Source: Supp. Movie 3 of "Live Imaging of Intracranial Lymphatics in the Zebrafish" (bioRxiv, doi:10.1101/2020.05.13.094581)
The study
The authors use confocal microscopy through the skull of living, anaesthetised zebrafish to examine vessels and cells in and around the coverings of the brain, and use injected tracers to test their function.

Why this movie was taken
It is part of a tracer test. A pigment-poor (casper) adult, Tg(mrc1a:egfp);Tg(kdrl:mcherry), was injected intracranially (into the fluid space, not the bloodstream) with Qdot705 and blue dextran (10,000 MW). The dorsal head is viewed. White: mrc1a:eGFP, a reporter for lymphatic endothelium that also marks non-tube-forming perivascular cells (FGPs). Yellow: kdrl:mCherry, blood vessels. Magenta: Qdot705. Blue: dextran and also skull autofluorescence, so blue alone is ambiguous. The movie opens with a 3D rendering and scroll-through of one Z-stack; changes there are changes of view or depth, not time. It ends with a single-plane time-lapse, sped up 25x: left, merged channels; right, Qdots only. No clock or scale bar is visible in the frames supplied.

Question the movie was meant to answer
Where are the injected tracers found relative to the mrc1a-positive and kdrl-positive structures, and does the signal move over time?

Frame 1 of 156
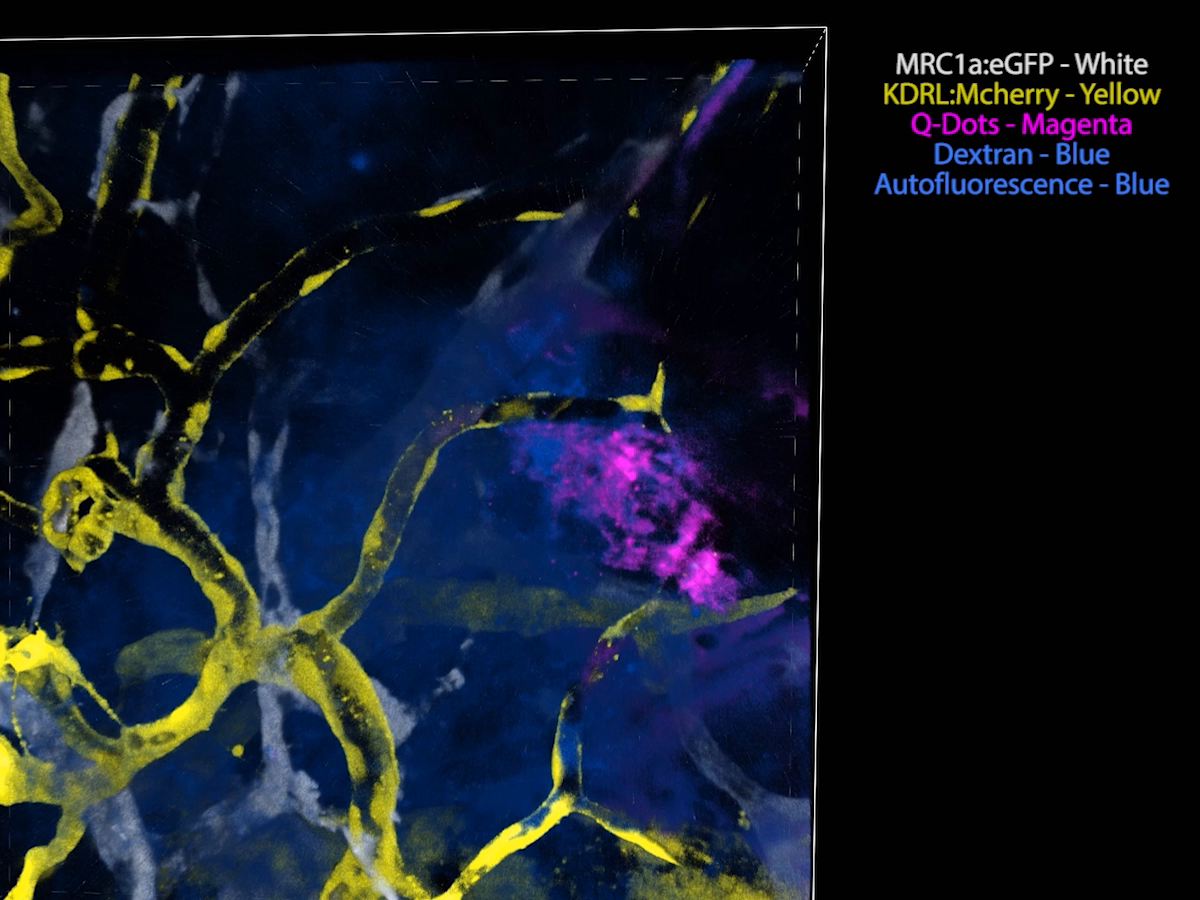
The adult zebrafish brain lies beneath meninges that carry two vessel systems. Blood endothelium, marked by kdrl:mCherry, encloses circulating blood. Lymphatic endothelium, marked by mrc1a:eGFP, would be expected to collect fluid, solutes and particles from the tissue and return them to the circulation. The mrc1a reporter also marks FGPs, perivascular cells that in other work take up material by endocytosis without forming tubes, so shape must help separate the two. Qdots and dextran placed in the fluid space test which compartment receives them: tracer filling a continuous mrc1a-positive tube would suggest drainage, while cell-sized puncta would suggest uptake.

Here the blood vessels form a branching network with hollow lumens, and elongated mrc1a-positive strands, probably lymphatics, run beside and across them. Most Qdot signal sits in an irregular, clumped patch beside a blood vessel, more like tracer held in tissue or at a deposit than vessel filling. A fainter, narrow Qdot streak continues in line with a broad mrc1a-positive band, hinting at lymphatic entry. Weak Qdot signal also overlies short stretches of two blood vessels. Because this is a 3D projection, overlap could mean stacking in depth, so the single planes must decide whether tracer is inside. The dextran cannot yet be told from skull autofluorescence, and flow cannot be judged here.

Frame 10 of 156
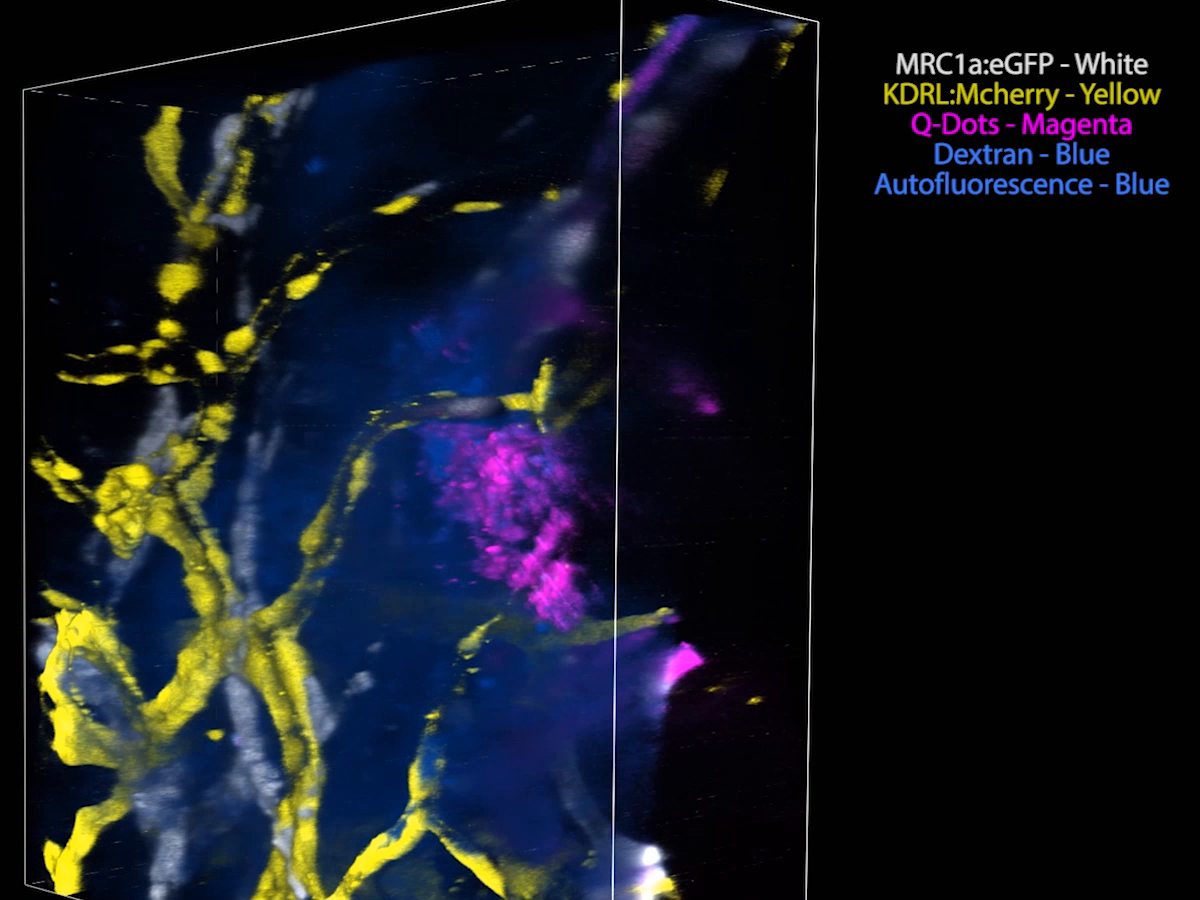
The tissue has not changed over this interval. The volume is being turned, so the apparent narrowing of the Qdot clump is foreshortening, and the beaded blood-vessel walls come from rendering rather than vessels breaking up.

The oblique view helps separate the compartments in depth. The weak Qdot signal over the lower blood vessel largely drops away as the angle changes, which weakens the idea that tracer was in that vessel and suggests it lay above or below. By contrast, the narrow Qdot streak stays in line with the broad mrc1a-positive band, as expected if tracer occupies a lymphatic, although adjacent tracer remains possible.

The main Qdot mass is still clumped and granular, with no vessel-like outline, so it probably marks tracer held near the injection site or taken up by cells. A second intense Qdot pocket appears at the cut side of the volume, showing that tracer is spread across several sites. Single planes are still needed to place it within a lumen.

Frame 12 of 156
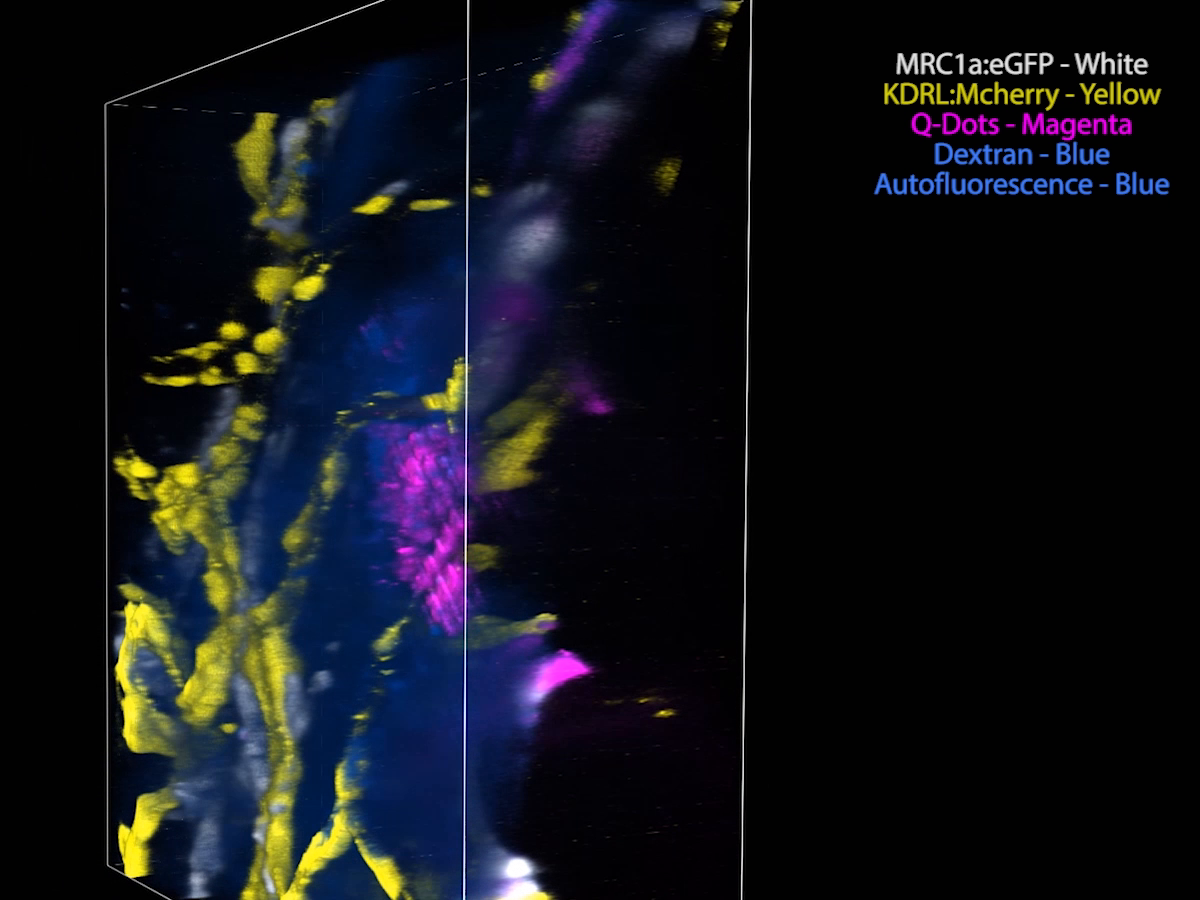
The tissue is still unchanged because only the viewing angle turns, but the steeper view sorts the structures by depth. The main Qdot mass narrows sharply as it nears edge-on and lies within the autofluorescent sheet, probably skull, with one set of kdrl-positive vessels on its outer side and others emerging deeper. Tracer therefore seems held in a fairly thin layer outside the blood vessels, as expected if particles lodged in or against bone, perhaps along the injection path. Its granules cannot be assigned to FGPs, since no matching mrc1a-positive cell bodies are visible within it.

The far narrow Qdot streak now separates further from the nearby mrc1a-positive band and runs parallel to it, so my earlier statement that it stays in line with that band was too strong. It may follow a separate, weakly labelled channel or a space alongside. Fainter Qdot signal still overlies other parts of the band, so lymphatic entry remains possible but unproven.

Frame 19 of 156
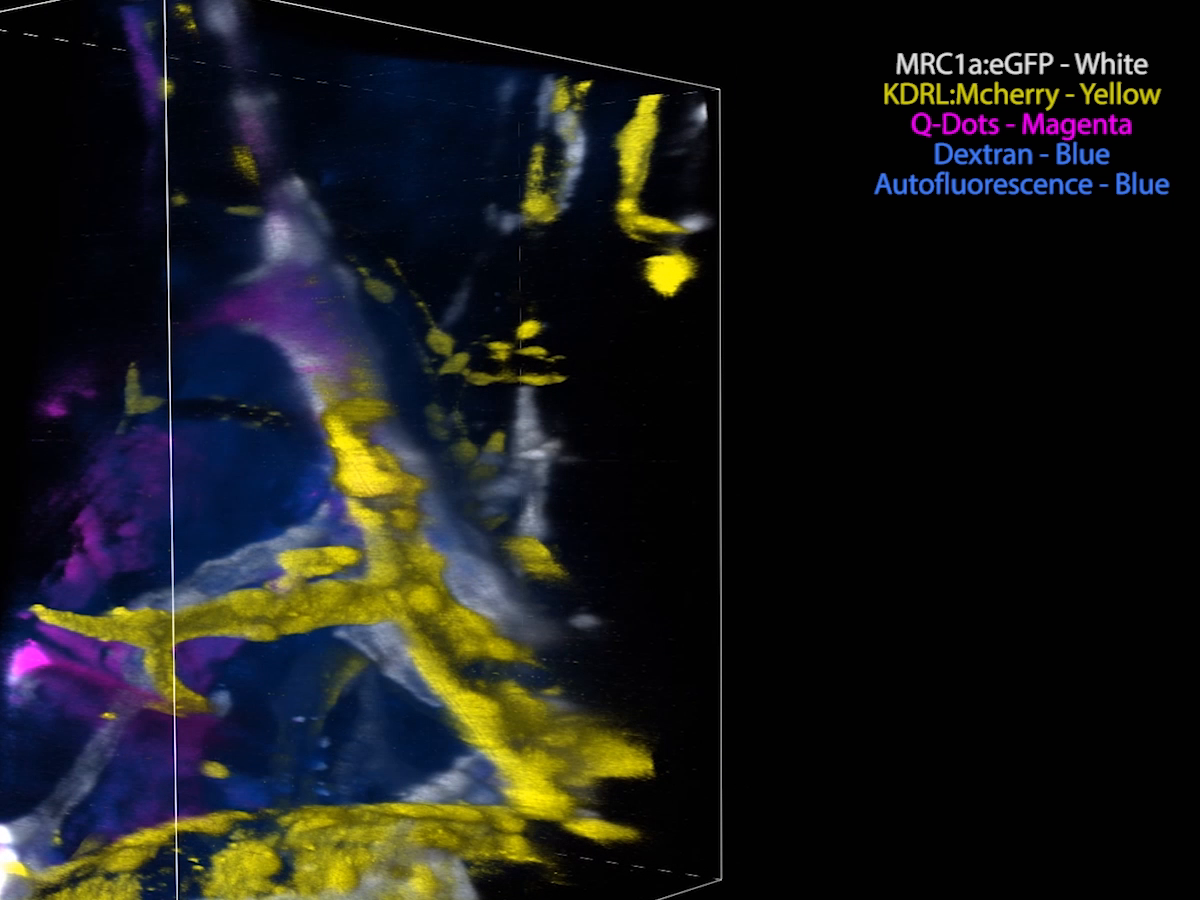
The tissue is unchanged: the volume turns through edge-on to show what is probably its brain-facing side. Here a large kdrl-positive trunk branches, with broad mrc1a-positive bands running closely beside it. Their length and continuity fit lymphatics travelling with blood vessels better than separate FGPs, although no lumen is resolved.

Edge-on, the granular Qdot mass collapses to a thin sheet embedded in the autofluorescent layer, well outside this trunk but beneath an outermost set of kdrl-positive vessels. If that layer is skull, as its autofluorescence suggests, the trunk and its mrc1a-positive bands lie inside the cranium, the outer vessels lie over the bone, and the mass is tracer held in or against the bone.

The deeper Qdots look different. Smooth, diffuse signal fills a widening of the mrc1a-positive band and fades along it, staying with the band as the angle changes. That strengthens the case for lymphatic entry, while most of the blood trunk shows no comparable Qdot signal. Other mrc1a-positive stretches also lack obvious Qdots, so any filling is patchy, and single planes must still confirm it.

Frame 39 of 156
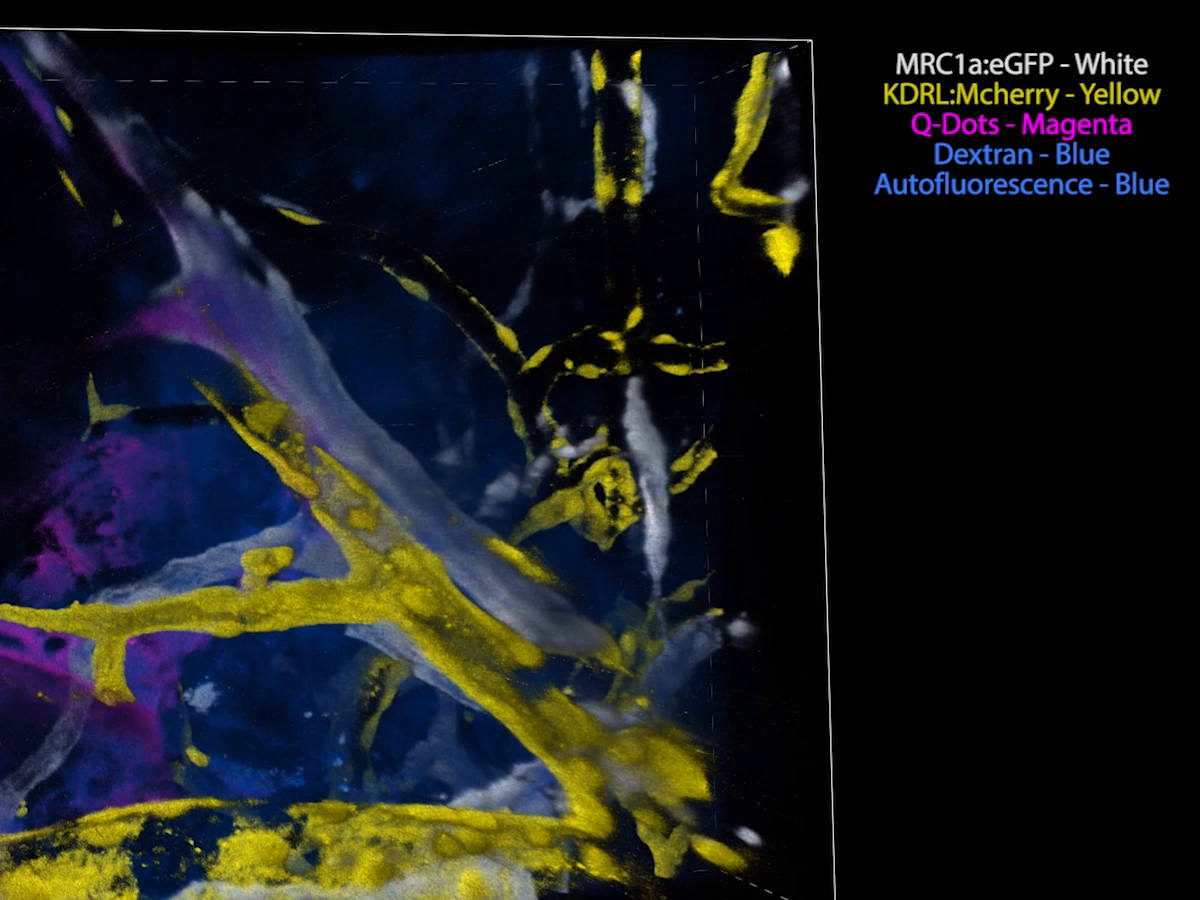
The tissue is unchanged. The volume swings to a nearly face-on view and then rocks slightly, so no flow can be inferred. The mrc1a-positive band now appears as a broad, continuous, smooth-edged structure alongside the kdrl-positive trunk, which strongly favours a lymphatic over a row of FGPs. Qdot signal is strongest on one side of its widening, extends into a short, tapering projection there, and fades along the band. That could be a tributary delivering tracer, or tracer pressed against the wall; single planes must decide.

Smaller blood vessels show dark lumens without obvious Qdots, which argues against widespread leakage into blood. Their wall swellings persist face-on, so they are probably endothelial cell bodies bulging around the lumen, not the rendering effect I proposed earlier. Short mrc1a-positive pieces near a vessel junction could be FGPs or cut lymphatic segments, and they carry no clear Qdot signal.

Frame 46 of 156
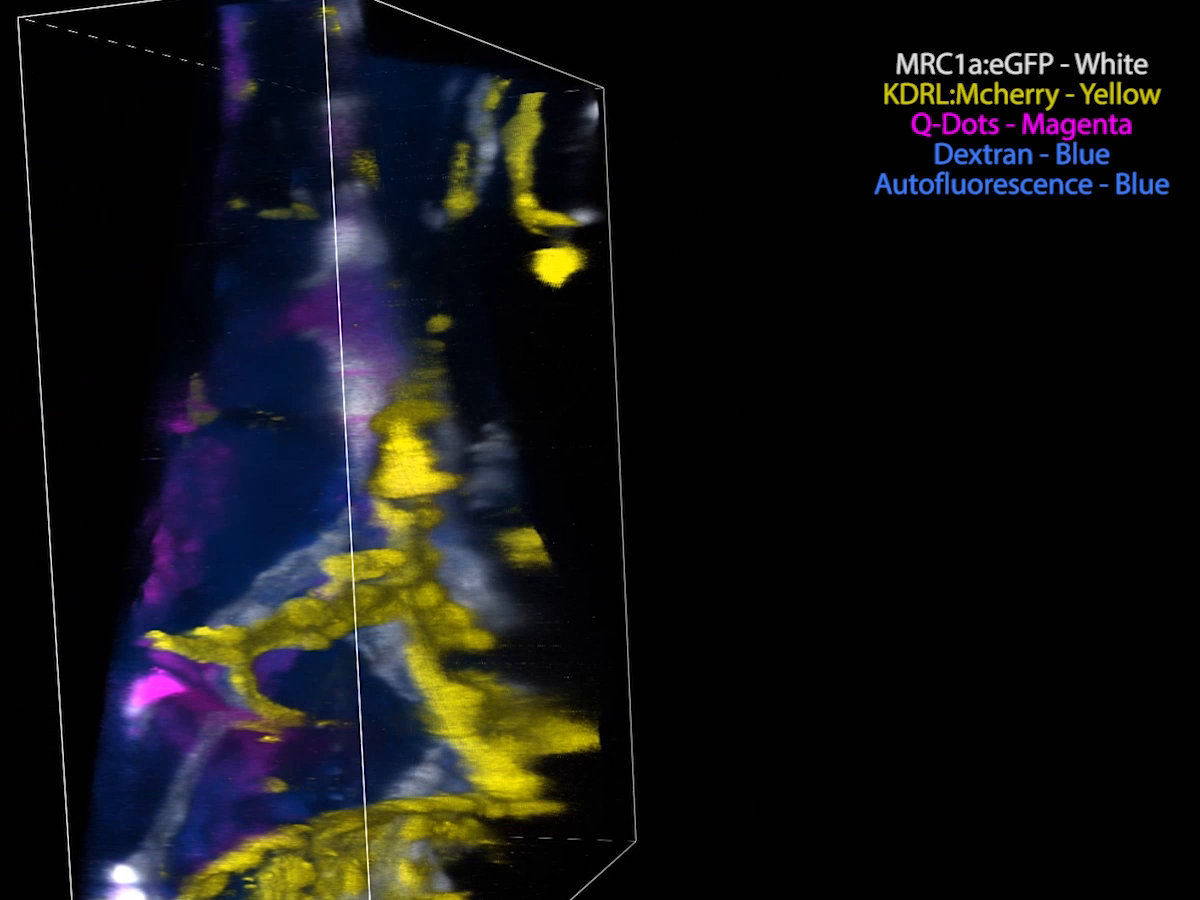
The tissue is unchanged: the volume turns from face-on toward edge-on, so structures shift only by viewpoint. The useful result is that the mrc1a-positive band keeps its diffuse Qdot signal at its widening, now seen as a tracer-rich stretch between two brighter mrc1a stretches, with the short projection still joined to its side. Chance stacking in depth would tend to separate at this angle, so tracer in the lymphatic, perhaps arriving through a tributary, becomes more likely. Blur along the depth axis still prevents telling lumen from wall.

The granular Qdot mass again separates from the band as a thin layer, supporting a distinct pool of retained tracer. An intense Qdot pocket comes into view beside a kdrl-positive branch. It has been turned into the field, not newly accumulated. A slim mrc1a-positive strand crosses the diffuse Qdots around it without obviously filling, so lying near tracer is not enough to load every mrc1a-positive structure.

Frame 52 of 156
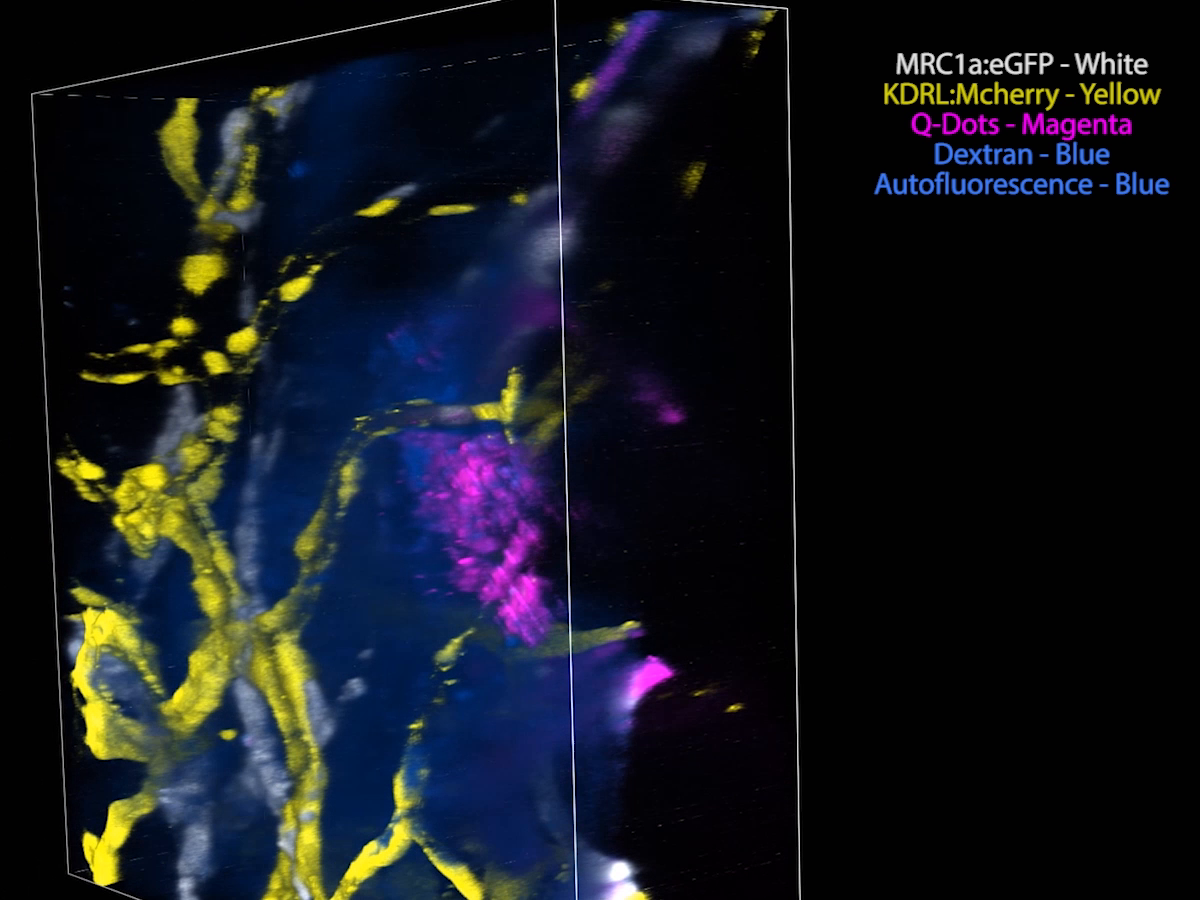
The tissue is unchanged; the volume swings through edge-on and returns toward its probable skull-facing side, so the tracer pools shift only with viewpoint. The two main pools occupy different depths: the granular Qdot mass opens into a broad, thin patch within the autofluorescent layer, while the mrc1a-positive band lies beneath that layer and keeps its diffuse Qdot signal between brighter mrc1a stretches. Seeing this from both sides makes chance overlap less likely and supports tracer in or against a lymphatic.

The granular mass still lacks a matching tube or mrc1a-positive cells, so it probably represents retained injectate or uptake by unlabelled cells. Discrete blue grains lie among and beyond the Qdots, hinting that dextran is held there too, although autofluorescence remains possible.

Outer mrc1a-positive strands follow kdrl-positive vessels on the far side of the autofluorescent layer from the tracer-rich band, and they show little Qdot signal. If the layer is skull, these are probably superficial lymphatics that bone separates from the injected fluid, which would explain why they stay empty without any difference in uptake ability. Small isolated mrc1a-positive bodies nearby could be FGPs, and they too lack clear Qdots.

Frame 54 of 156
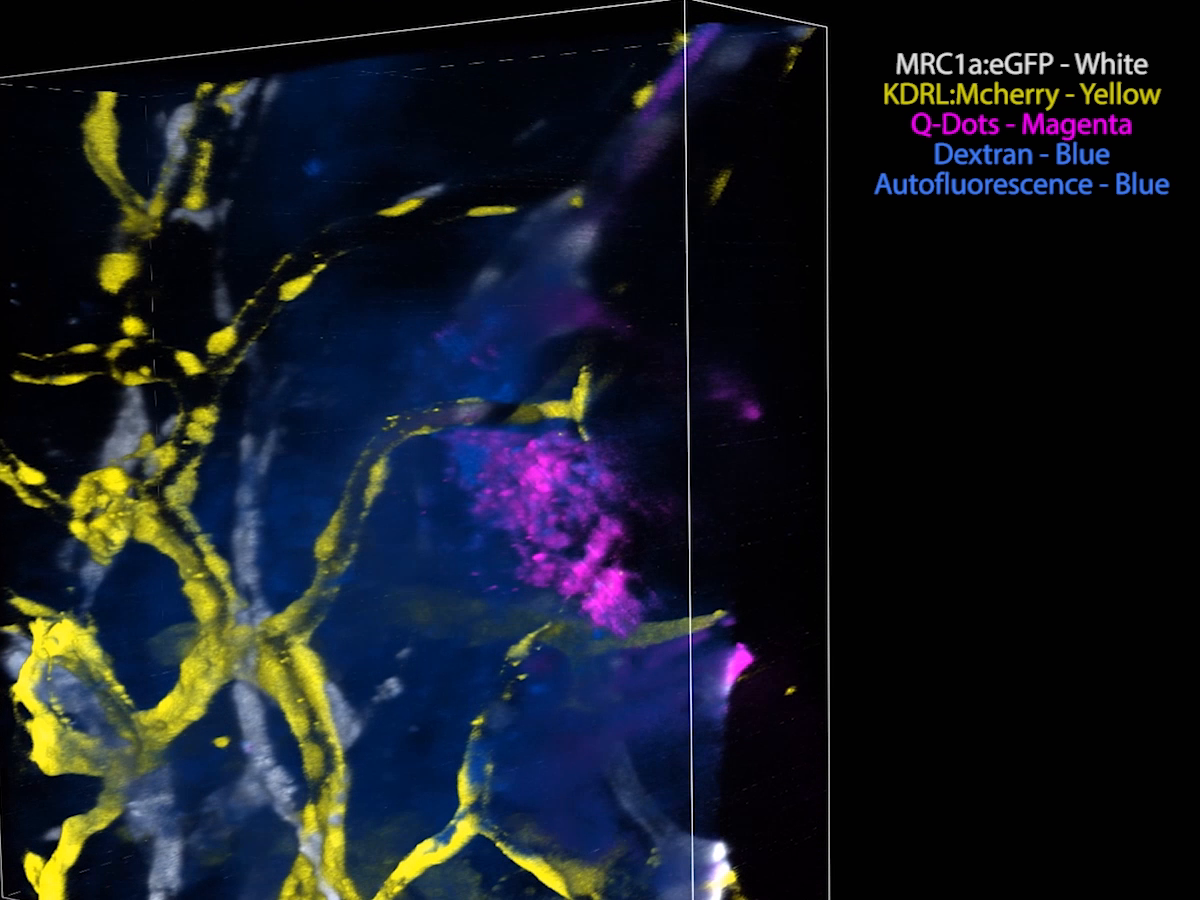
The tissue is unchanged: the volume keeps turning toward face-on, so the wider Qdot mass and more open vessel network are effects of viewpoint.

The opened view helps most at the blood-vessel junction. An mrc1a-positive strand can be followed up to the junction and picked up again beyond it, as expected if one lymphatic crosses the kdrl-positive vessels without joining them. It carries at most a speck of Qdot signal, so tracer loading remains local. The small mrc1a-positive body beside the neighbouring vessel lies just off the tip of a tapering mrc1a-positive projection; it could be an FGP or the end of a short lymphatic branch, so its identity is less certain than I suggested.

One thin kdrl-positive vessel bordering the Qdot mass keeps a weak grey-purple stretch between its walls. This small rotation cannot separate tracer inside it from signal behind it, so some entry into blood vessels is not excluded.

